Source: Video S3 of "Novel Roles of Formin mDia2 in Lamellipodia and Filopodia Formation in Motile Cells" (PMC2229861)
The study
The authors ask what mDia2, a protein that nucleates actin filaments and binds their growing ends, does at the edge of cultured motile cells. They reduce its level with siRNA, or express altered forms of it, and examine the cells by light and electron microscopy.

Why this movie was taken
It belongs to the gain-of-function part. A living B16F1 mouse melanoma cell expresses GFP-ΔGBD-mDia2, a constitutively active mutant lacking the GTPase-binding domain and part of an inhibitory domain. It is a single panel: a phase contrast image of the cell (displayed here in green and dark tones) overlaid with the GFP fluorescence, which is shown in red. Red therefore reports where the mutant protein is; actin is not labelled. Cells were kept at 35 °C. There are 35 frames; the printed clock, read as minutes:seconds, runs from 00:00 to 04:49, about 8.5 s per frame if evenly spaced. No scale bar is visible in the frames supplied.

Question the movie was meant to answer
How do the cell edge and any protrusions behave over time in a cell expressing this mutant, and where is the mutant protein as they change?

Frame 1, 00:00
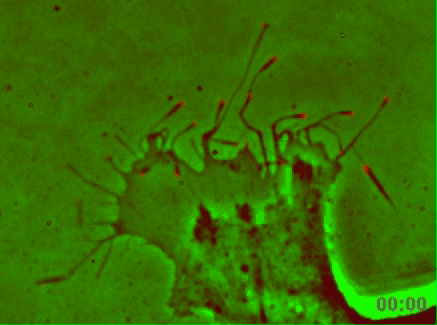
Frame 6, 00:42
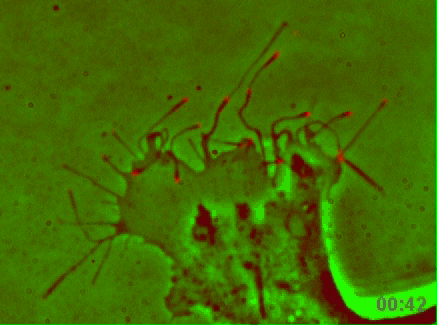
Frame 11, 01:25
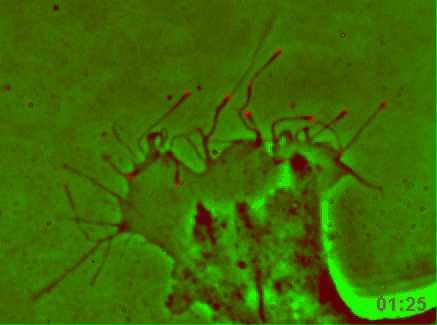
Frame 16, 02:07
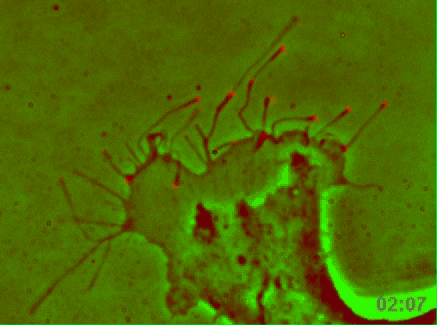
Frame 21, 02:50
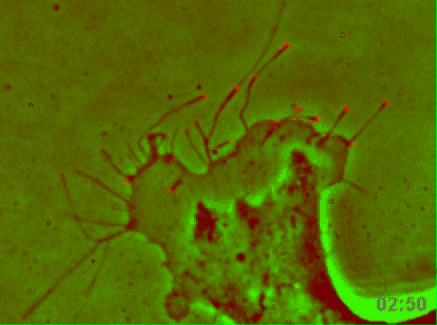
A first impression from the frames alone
A dense rod outside the main cell outline enters the cell with its mutant-marked end leading, the reverse of normal filopodial polarity. Frames show a thick rod whose mutant spot faces the cell. It reaches the margin by about 00:42 with its length similar, then its dense part disappears into the corner and leaves a thin tail. Barbed ends normally face a filopodium's distal tip and mDia formins sit on barbed ends (established), so this bundle is probably reversed inside its membrane tube (inference). It may have turned round, been nucleated backwards, or be the displaced core of another filopodium. The fast first phase fits sliding or pulling; the later phase with a nearly fixed far end could also be growth in front with loss behind.

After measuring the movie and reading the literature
A detached-looking rod heads back to its cell
In one melanoma cell, a single thick rod lying outside the cell carries a filament-growing protein on the end facing the cell, and that end moves back to the cell margin at about the speed at which such protrusions normally grow outward.

Whether this rod is truly reversed, and whether it grows or is pulled, cannot be tested here: that needs filament polarity, labelled actin and membrane, and a mark on the bundle. What follows rests on one rod in one cell. None of four other movies shows a second case, and most of those are weak tests.

Filopodia normally grow outward, with barbed filament ends, and any formin riding them, at the outer tip. Here a thick rod outside the margin has its bright mutant spot on the end facing the cell. The raw fluorescence panel of Fig 6C shows the same, while other free clubs carry theirs at the far end. Drift is negligible. The observation is real.

Before the spot touches an older one (frames 1-5), the marked end advances at 4.15 um/min while the dense rear follows at 2.3-2.8, so the dense part lengthens by 16-21%. Against growth, the span to the faint tail end stays constant (6.09 to 6.02 um), and the half-maximum length is almost flat until frame 4; sliding plus refocusing could give this. The rod also pivots by about 15 degrees. Its speed matches the paper's outward growth rate, median about 4.2 um/min. Eighteen other tracks here reached at most 2.6, but the tracker did not list the rod itself, so that comparison is weak.

A faint thread runs from the marked end to a neighbouring filopodium's stalk, and its meeting point slides towards the cell. At the margin the spot merges with an older one and fades within about 40 s; entry deep into the cell is not shown. The outer end rests by a static speck, then swings free and shortens.

I favour a usual club bundle with its formin end towards the cell, growing as it loses its rear (about 45%). The paper shows treadmilling in such clubs, tapered rears, and one club with a thin extension beyond its blunt end. Passive pulling (30%) and a folded flexible filopodium (17%) remain open; a neighbour does arch back.

Fig 6C prints the rod, but no passage found discusses it; several figures unrelated to this video's panel were not opened. The nearest other paper opened, PMC2910478, reports B16F1 filopodia moving inward as bundles, without a formin-marked leading inner end. What is left as new is that single orientation and approach, an unrepeated case of known club filopodia.

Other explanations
1. Passive pulling or sliding of the rod along the thread, or zipping along the neighbour's stalk: about 30%. For: faint-tail span constant, meeting point moves to the cell, rod pivots. Against: dense body lengthens 16-21% in frames 1-5 and dense rear lags; focus could explain this.
2. A normal-polarity flexible filopodium, folded or arched so its tip points at the cell: about 17%. For: the paper calls these filopodia very long, flexible and unattached, and a neighbour arches with its spot by the margin. Against: no stalk is seen leaving the outer end and that end swings free from frame 20; it could have broken or been out of focus earlier.
3. A broken-off fragment touching by its tip: about 6%. For: looks detached. Against: the thread, and later continuity with the margin; neither proves shared membrane.
4. Overlay, drift or repeated-frame artefact: under 2%. Drift is negligible and the raw GFP panel agrees. The frame 22 red drop is after the event.
5. A filopodium of another cell: under 2%; none is visible on that side in the movie or Fig 6C.

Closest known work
Nearest: PMC2229861 (opened, source): same mutant, same clubs, treadmilling; the growth described is outward. Left as new: one club with its mutant-marked end facing and approaching the cell, shown in Fig 6C but not discussed in passages found.
PMC2910478 (opened): B16F1 lateral filopodia move along the edge or towards the cell body, merge, and some are pulled into the transition zone. Differs: no formin mark, no free rod.
PMC8960877 (opened): filopodial shafts twist, buckle and flow rearward. Differs: no formin-marked leading inner end in passages read.
PMC13578904 (opened): actin in pulled axonal nanotubes retracts to the base without myosin II. Differs: pulled tubes, neurons, no formin mark.
PMC10047565 (opened): B16-F1 filopodia and mDia2; no reversed rod in passages found.
PMC6689027 and PMC9727120 (not opened, abstracts only): formin-dependent filopodial adhesion; mixed actin polarity in lamellipodia.

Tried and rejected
Drift, overlay shift and spliced frames as causes (rejected). Constant rod length: not settled, because the dense part grows 16-21% in frames 1-5 but the faint-tail span does not. Fast motor pulling as a necessity (not needed, since speed matches published outward growth). Comparing with other tips in the movie (weak: 18 tracks, maximum 2.6 um/min, but the tracker failed to list the rod). Following the spot into the cell (failed: merges and fades). Outer end pinned throughout (rejected: it moves in frames 1-5). Rod profiles to separate sliding from growth (too noisy).

